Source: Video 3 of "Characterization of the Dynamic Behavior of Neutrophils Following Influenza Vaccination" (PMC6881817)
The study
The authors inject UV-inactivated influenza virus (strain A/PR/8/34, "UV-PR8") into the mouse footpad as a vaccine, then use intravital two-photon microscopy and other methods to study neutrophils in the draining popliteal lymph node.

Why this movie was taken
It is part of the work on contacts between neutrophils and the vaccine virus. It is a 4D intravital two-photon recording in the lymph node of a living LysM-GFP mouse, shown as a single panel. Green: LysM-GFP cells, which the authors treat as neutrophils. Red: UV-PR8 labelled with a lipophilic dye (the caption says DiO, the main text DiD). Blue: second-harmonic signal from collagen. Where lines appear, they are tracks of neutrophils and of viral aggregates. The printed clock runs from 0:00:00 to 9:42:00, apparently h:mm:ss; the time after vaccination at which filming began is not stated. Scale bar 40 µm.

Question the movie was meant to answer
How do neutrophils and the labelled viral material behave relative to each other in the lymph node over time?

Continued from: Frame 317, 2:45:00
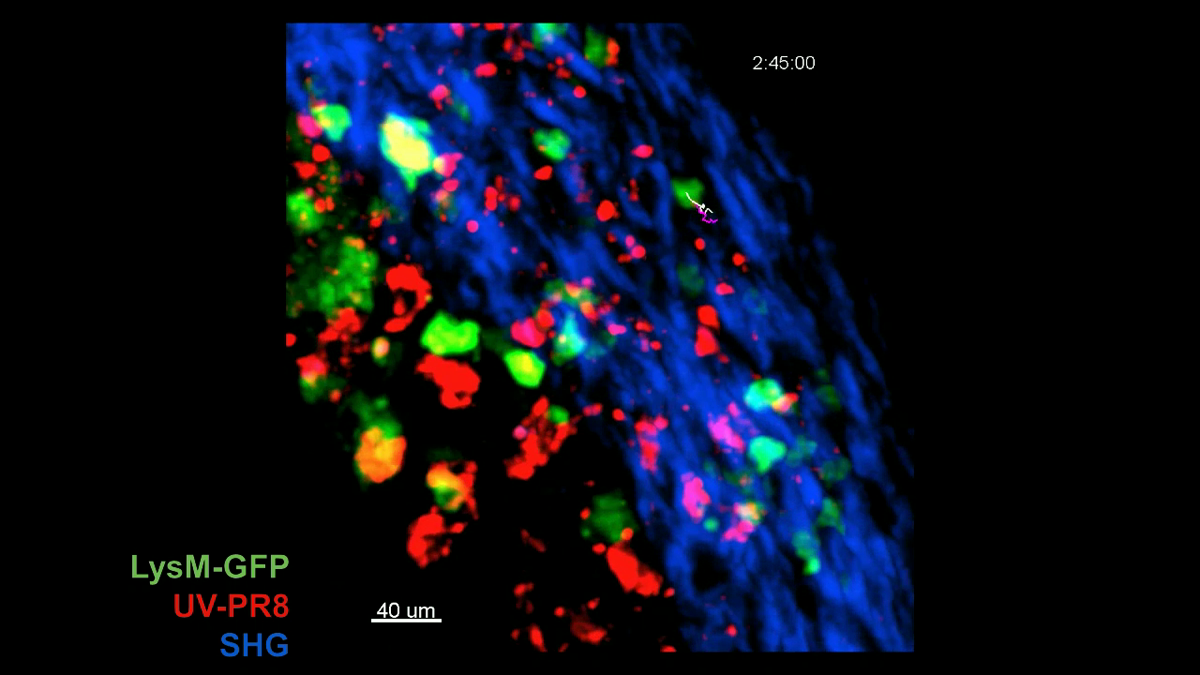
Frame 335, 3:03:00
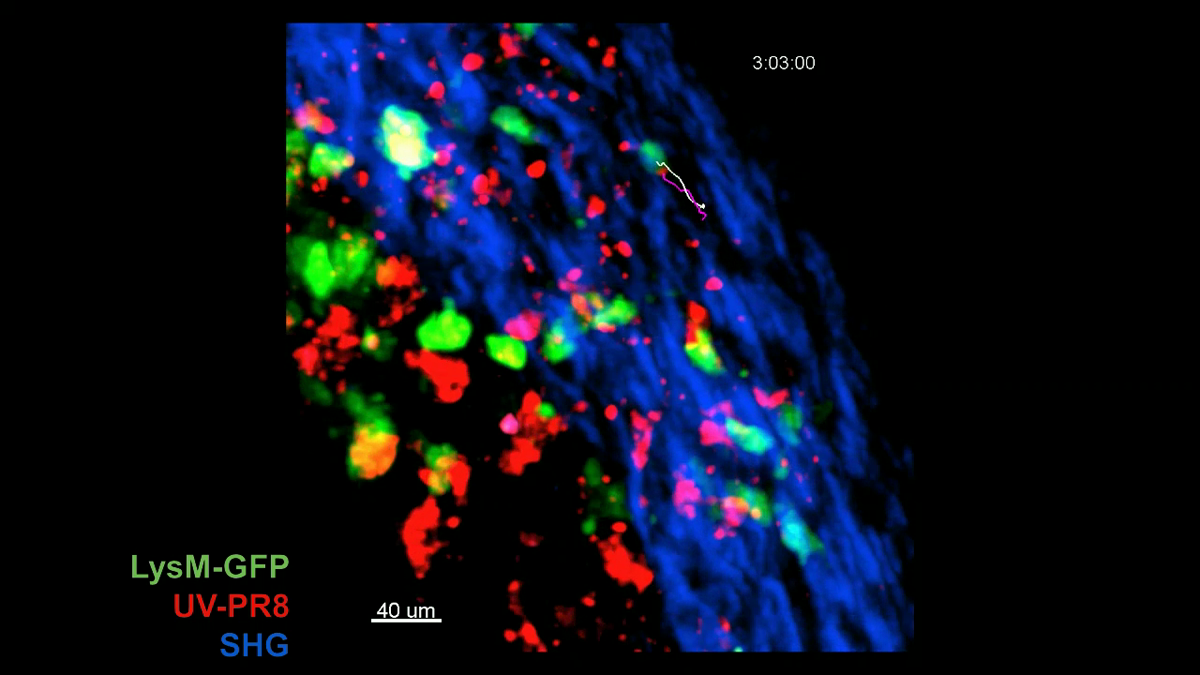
The tracked neutrophil now makes its clearest advance with virus behind it. Cell and spot move together by roughly 25 µm along the capsule beyond tissue drift, in bursts, and at 3:03 the viral spot lies at the cell's rear. This reverses my view that the case for carriage was weakening: the gap was temporary, and an attached or engulfed particle dragged by a crawling cell is now the likelier reading, though the two could be following the same channel.

Other capsule neutrophils still move without visible cargo. One leaves its small viral spot and, mostly after 2:51, crawls about 35 µm to a larger deposit, stretching over its lower part by 3:00.

The dim deep patch condenses again into bright lobes, so its cells are probably regrouping or rising in depth. Beside it, the ring-like remnant breaks into a compact piece and specks, with slight GFP overlap at its upper edge by 3:00. Neutrophils may be reshaping it, but host-cell movement or a depth shift would look similar. The large deep masses remain anchored.

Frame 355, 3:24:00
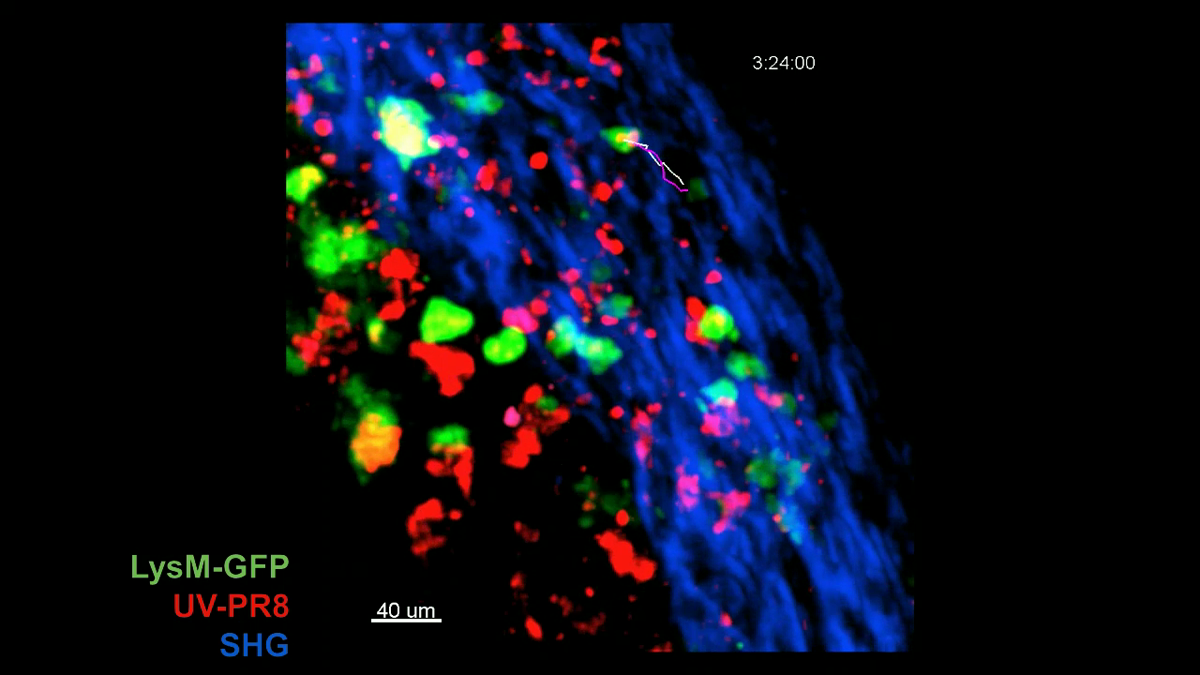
The tracked neutrophil now meets a second viral body, and its own cargo briefly merges with it. After a slow phase to about 3:12, it turns deeper and advances roughly 13 µm by 3:24 beyond tissue drift, still with its viral spot at the rear. From 3:15 its front spreads over another viral spot that had lain ahead of it since at least 3:00. The strong overlap at 3:18–3:24 therefore comes largely from crossing this stationary body and is not evidence that the cargo has been internalised. Shared movement since 2:45 still makes attachment or uptake likelier than two objects sharing a channel. At the deep margin, another compact GFP cell keeps strong viral overlap while moving about 20 µm, a second possible carrier.

Elsewhere, contact still does not commit a cell to transport. The neutrophil on the larger capsule deposit rounds up and shifts from its lower end to its side. Near the inner capsule edge, a cell briefly presses over a viral spot at 3:18–3:21, then largely loses overlap; another leaves virus and joins a GFP neighbour.

The deep cluster dims, then partly brightens again, so it shows no sustained growth.

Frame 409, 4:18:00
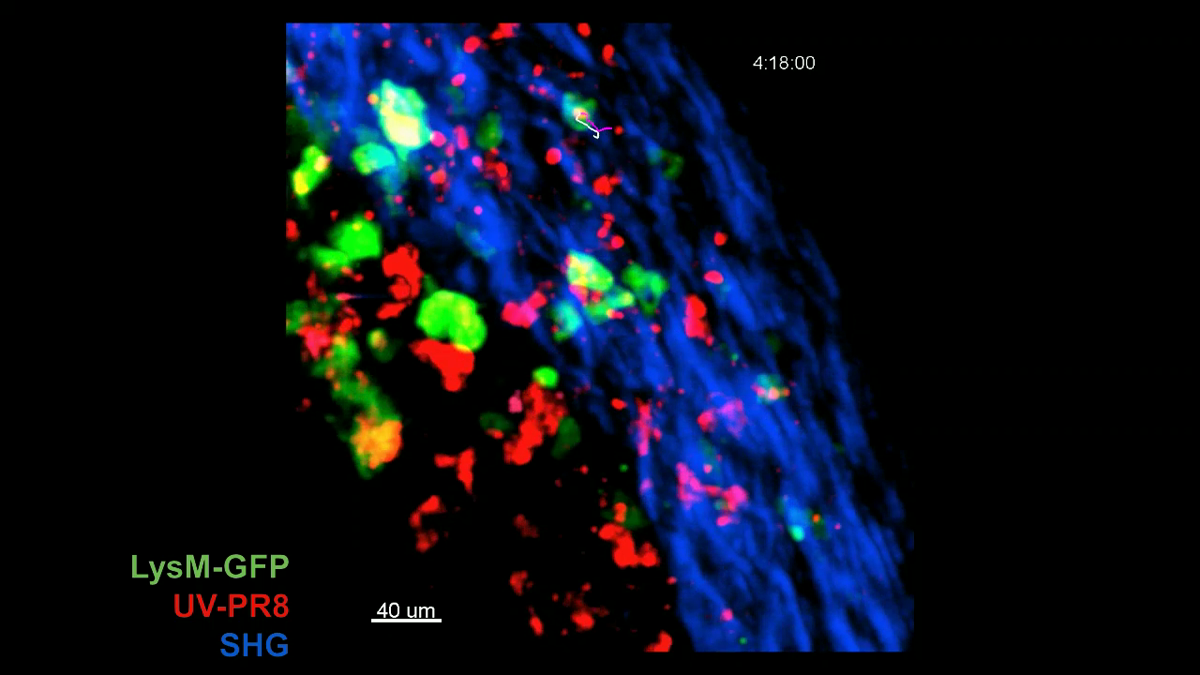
LysM-GFP cells now move from viral deposits toward one another, leaving most of the virus behind. The smaller cell touching virus at the inner capsule edge crawls about 20 µm, meets the large rounded GFP body freed earlier from the curved deposit by 3:48, then presses against it. By 4:18 they form a nearly 40 µm unit abutting the compact deposit. Tight adhesion is likelier than fusion.

The neutrophil on the larger capsule deposit elongates away after 3:42 and travels roughly 65 µm by about 4:09, near 2.4 µm/min, apparently joining GFP cells around virus at the inner edge. Such convergence could reflect cell-to-cell attractants, but the virus there could also draw them.

The tracked cell comes away from the two merged viral bodies with only one. From 3:42 a spot stays behind, close to where the second body had lain, while another travels on through a slow, zigzagging phase and an advance after 4:00. Transport of a small load is supported, but after the merger I cannot say whether this is the original particle.

Deeper, one cell leaves its deposit, briefly reaches the virus-filled body and disappears from view by 3:42. The cluster condenses, while the ring-like remnant of the curved deposit opens into a hook, possibly as its host cell changes form.

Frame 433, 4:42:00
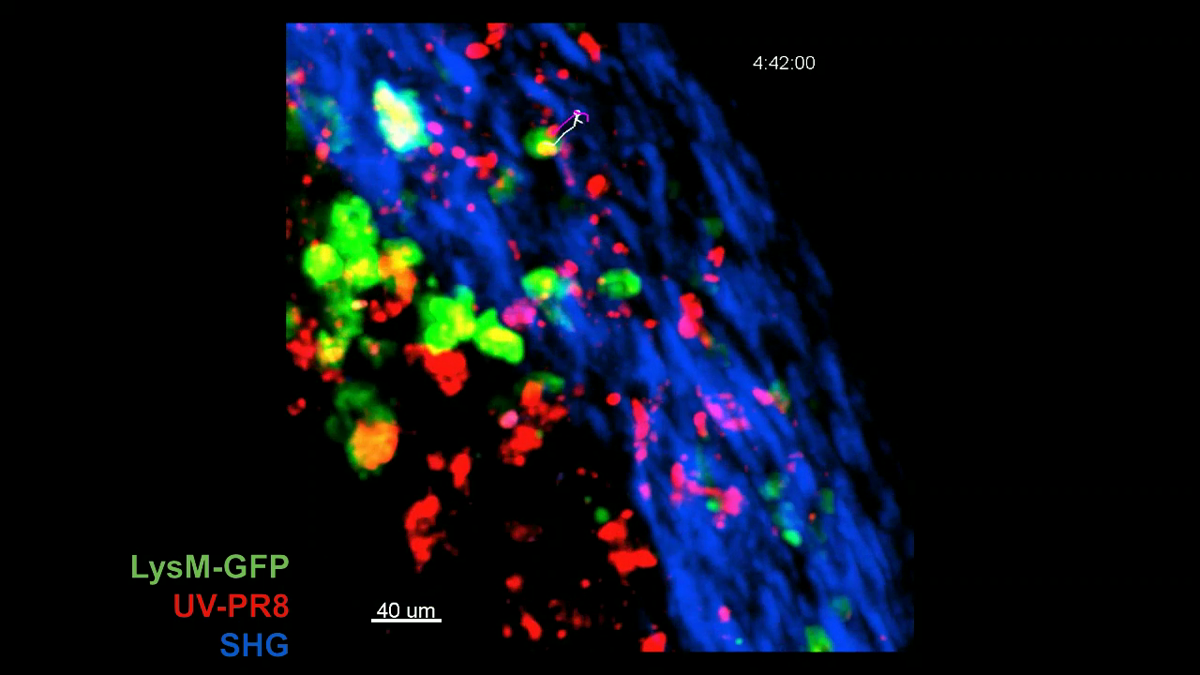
LysM-GFP cells now converge sharply at the deep margin, and laser injury becomes a serious rival to virus as the trigger. A multichannel flash crosses this site at 4:21 and leaves a pale spot. Between 4:24 and 4:30, two nearby GFP cells, one overlapping virus, appear to join the existing GFP body beside it. By 4:42 a multilobed cluster lies within about 25 µm of the spot, and GFP overlaps the top of the hooked remnant of the curved deposit from about 4:33. In other work, neutrophils in this node swarm to laser injury (PMC8231499). A dying host cell is another candidate, since vaccine material can kill sinus macrophages (PMC6262026), but nothing here reports cell death.

Another GFP cell, probably the one that crossed the capsule earlier, leaves the inner-edge group after 4:24, crosses a viral deposit and presses against the large rounded body by 4:36. It covers roughly 55 µm at 4–5 µm/min. The deposit stays behind, though overlap within the cell could be a small load.

The tracked cell lingers until about 4:30, then moves deeper by roughly 25 µm, its viral spot trailing at the rear. This is clear carriage-like movement. From 4:39 it also spreads over another viral spot that was already lying there, which accounts for the strong overlap at its front.

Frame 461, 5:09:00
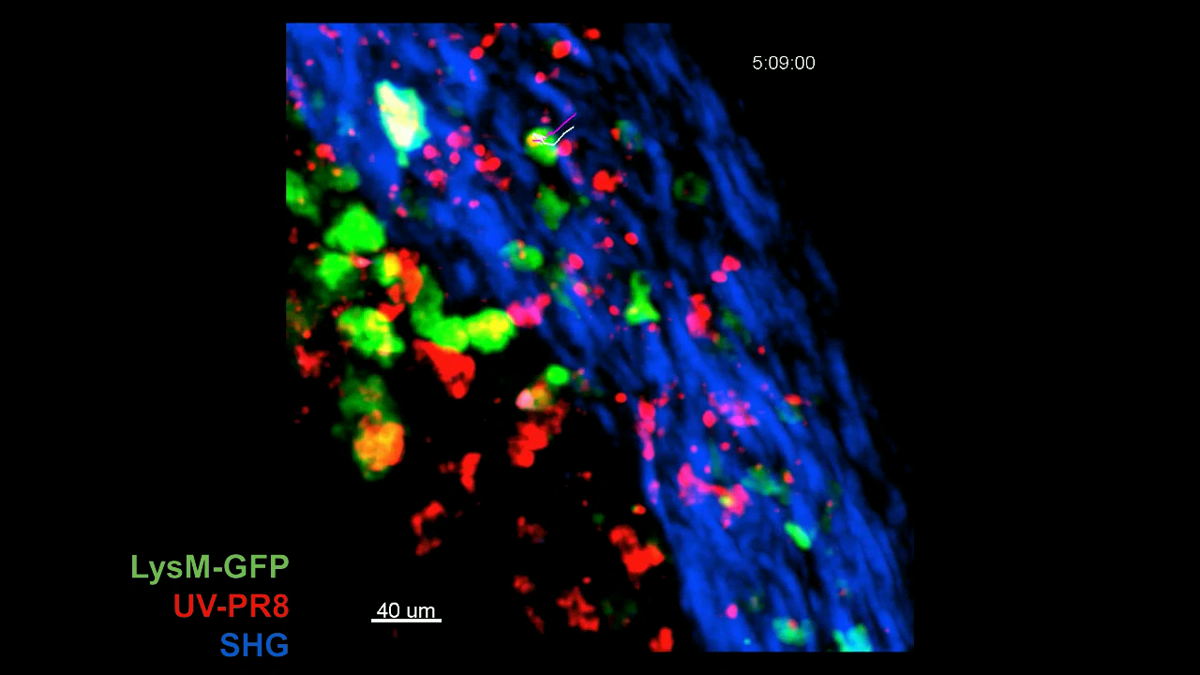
The deep cluster disperses instead of growing, which weakens local laser injury as a sustained swarm trigger. From 4:48 its lobes separate, and by 5:09 GFP cells sit above, beside and below the hooked remnant of the curved deposit, so its members are probably redistributing around virus.

Another cell detaches from the large rounded GFP body after 4:45 and crawls about 40 µm to the angular mass by 4:54, at about 4 µm/min. It keeps viral overlap while crossing virus-poor tissue, making a small load more plausible than chance alignment. It rounds up against the mass at 5:00, then disappears by 5:06, probably leaving the imaged depth.

The remaining rounded body reaches out to virus at the capsule edge by 4:54. It becomes a chain about 60 µm long, probably several adhering cells, bridging deposits that stay in place.

The tracked cell pauses over the viral spot it has just reached, and this spot and its own cargo merge in view from 4:48 to 4:57. When they part at 5:00, one remains near its earlier place and one stays inside the cell's outline. The cell again keeps a single load, but which particle it holds is unknown, so the apparent shift of virus across the cell says little about uptake.

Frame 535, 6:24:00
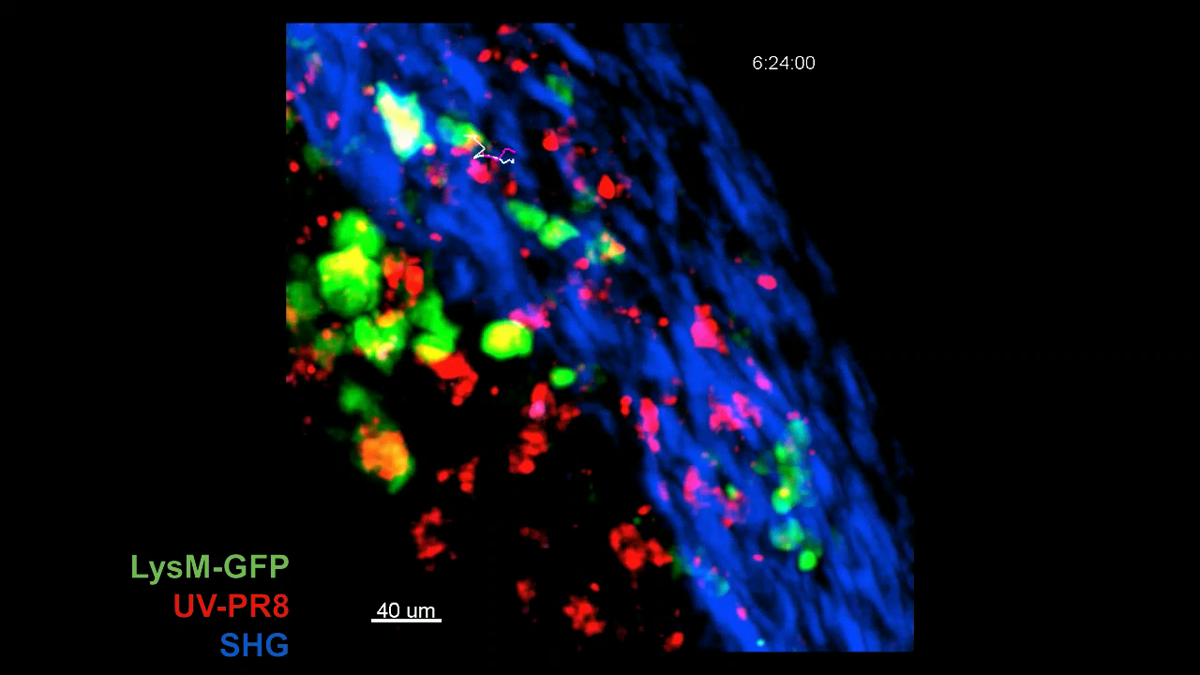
LysM-GFP cells regroup at the deep margin and gain virus, so the dispersal I described was temporary. By 5:57 they form a compact multilobed column, still about 60 µm long at 6:24. Viral overlap at its centre grows from about 150 µm² at 5:30 to over 400 µm² by 6:24. The hooked remnant of the curved deposit beside it keeps most of its area, whereas the looser deposit on the column's other side falls from about 200 to 100 µm². The column's cells may be gathering up those pieces, but a depth shift could mimic this.

The chain bridging deposits separates by 5:33, confirming several units. Its outer member stays beside capsule virus as a body about 30 µm across, with viral overlap over roughly half of it at the start and slightly less at the end. That is a stable contact or load rather than progressive uptake, and this body may be a macrophage or a cluster. Another GFP cell keeps pressing on the compact deposit.

The tracked pair creeps until about 5:57, then speeds up, moving some 45 µm overall. Virus still overlaps the cell, supporting carriage, but nearby viral spots make the cargo's identity uncertain.

In the outer capsule, GFP cells line up over roughly 80 µm by 6:24, perhaps guided by collagen or a channel.

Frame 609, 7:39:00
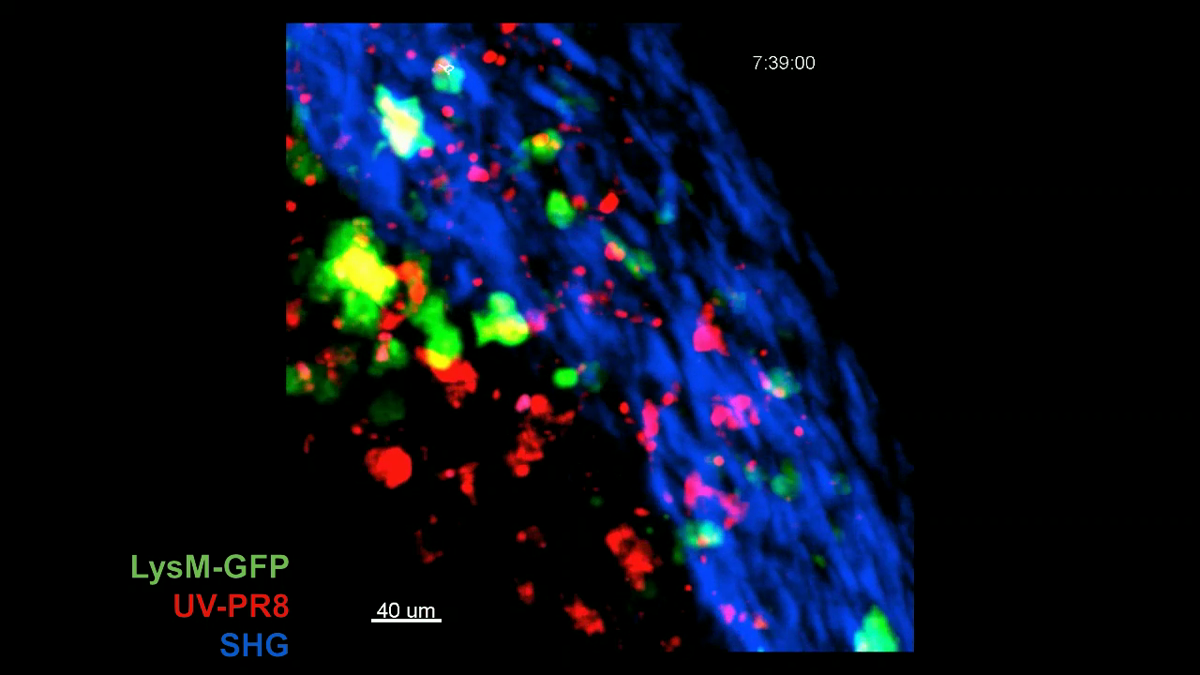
The deep virus-filled body suddenly loses its GFP while keeping its virus. GFP over the virus is steady until 6:36, then falls to background by 6:45, mostly within six minutes. The UV-PR8 mass stays nearly in place, though its outline shrinks by about a third. No GFP cell is seen crawling away and neighbouring GFP cells stay bright, so rupture and leakage of soluble GFP from a dying cell becomes a serious explanation, alongside a cell slipping out of the imaged depth. No death marker is present to decide. Either way, GFP and virus were not one stable unit.

At the deep margin, the column compacts instead. Its outlying lobes thin after 6:36, while viral overlap spreads through the remaining cluster, from about 500 to 700 µm² by 7:30, and onto the neighbouring curved deposit. That is consistent with local uptake or close packing around virus.

The tracked neutrophil crawls about 45 µm by 6:51, curls beside the bright capsule cell, then lingers with viral signal still at it, so carriage need not mean continuous travel.

The outer capsule row scatters by 7:03, so it was a passing alignment. The large inner-edge body becomes lobed by 7:39, with viral overlap still over a third or more of it, while the cell on the compact deposit stays.

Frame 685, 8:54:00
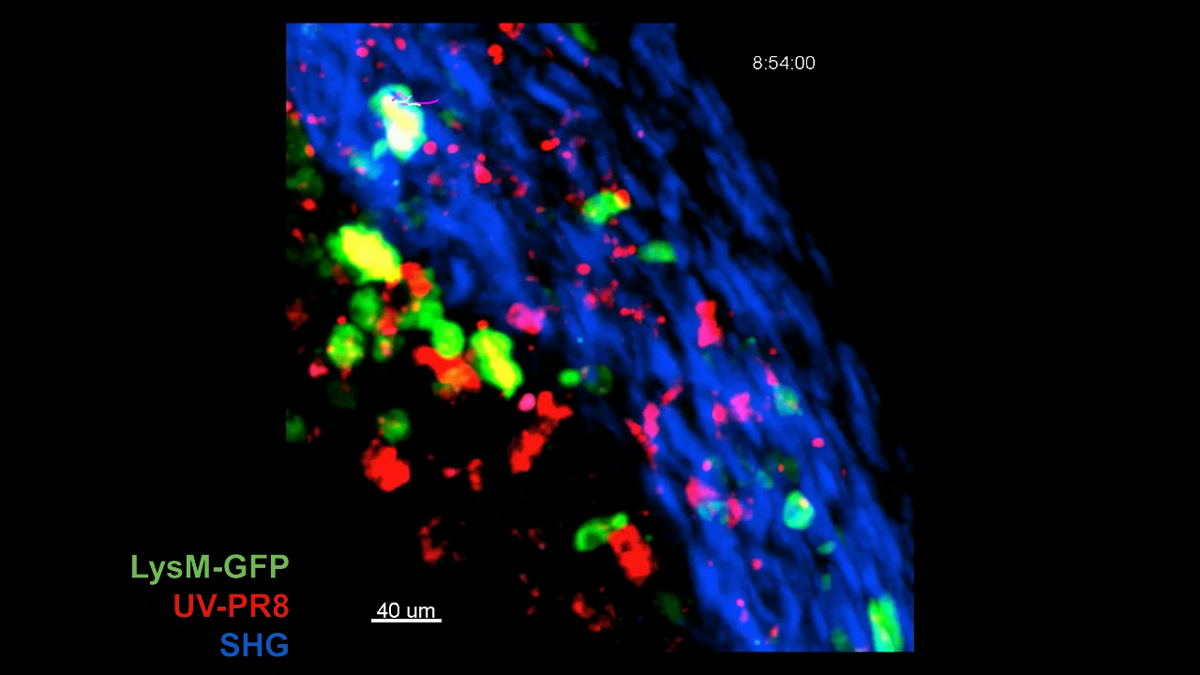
A LysM-GFP body now leaves one viral deposit for another. The large inner-edge body rounds up by 8:15, detaches from the capsule deposit, and presses against the cell on the compact deposit at 8:30. It then curls along that deposit and separates by 8:45, some 20 µm from its start. Viral signal covers about a third of it before contact and nearly half just after. That could be acquisition, but the body showed as much viral overlap well before this contact, both deposits largely remain, and layering in depth could mimic it. Net uptake is therefore unproven.

Another cell crosses from the capsule to a deeper deposit by 8:15, overlaps it at 8:30, then moves to its far side, losing most overlap: contact without obvious removal.

The tracked neutrophil stays nearly still until 8:03, then crawls about 30 µm onto the bright capsule body, where its cargo can no longer be distinguished. The deep cluster sheds separate GFP cells, leaving a compact, virus-overlapping core about 40 µm long.

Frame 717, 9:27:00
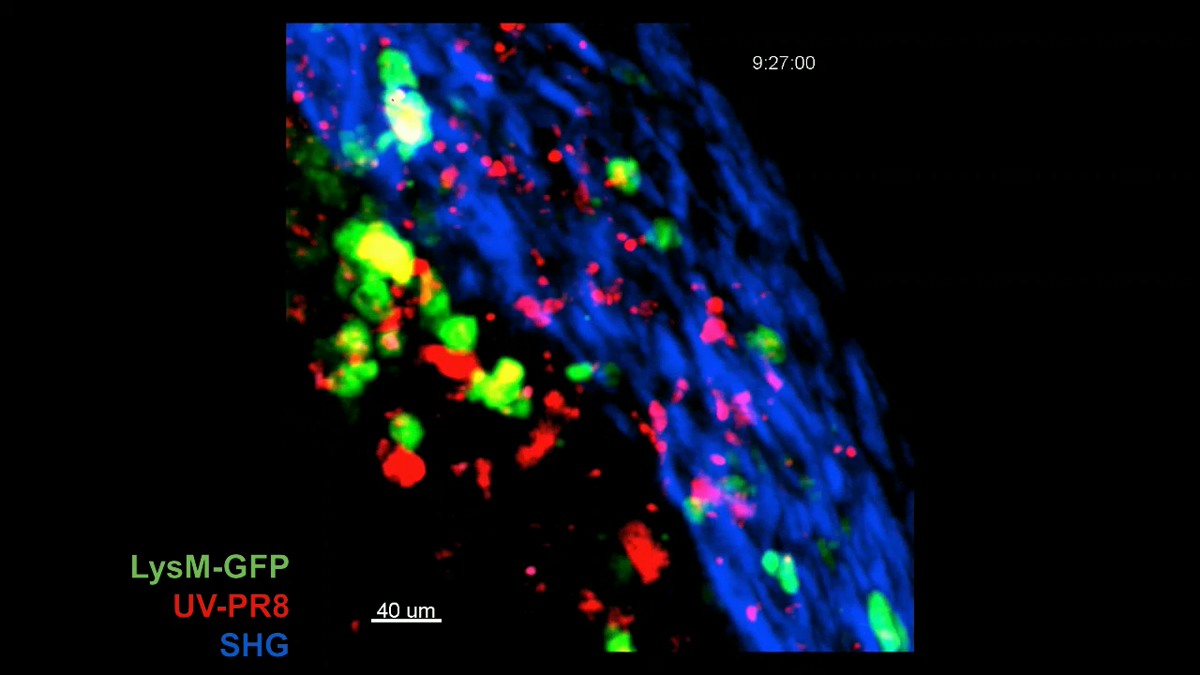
A LysM-GFP body stays at the compact deposit with virus still inside its outline, but its load does not grow. It touches the deposit again by 8:57, so its separation was brief. Overlap then concentrates in one upright lobe from 9:06 while the rest of the body reshapes around it, as expected if some virus is inside or firmly attached. A second lobe appears at about the same time as dim GFP leaves the deposit, so a neighbour may have joined; viral overlap falls from about half of the body to about a third by 9:12, partly recovering by 9:24. Most of the deposit remains in place.

In the capsule, another GFP cell begins with a viral spot at its edge, overlaps it by 9:06, then moves about 15 µm with the signal still in its outline. This is a plausible case of uptake and carriage, though overlap in depth is possible.

The cell on a deeper deposit near the capsule presses back onto it at 9:15, then disappears by 9:21, leaving virus behind. At the deep margin, another arrives beside a virus-overlapping cell by 9:27, while the compact core persists. A GFP lobe also extends from the tracked cell's capsule partner, but its identity is unclear.

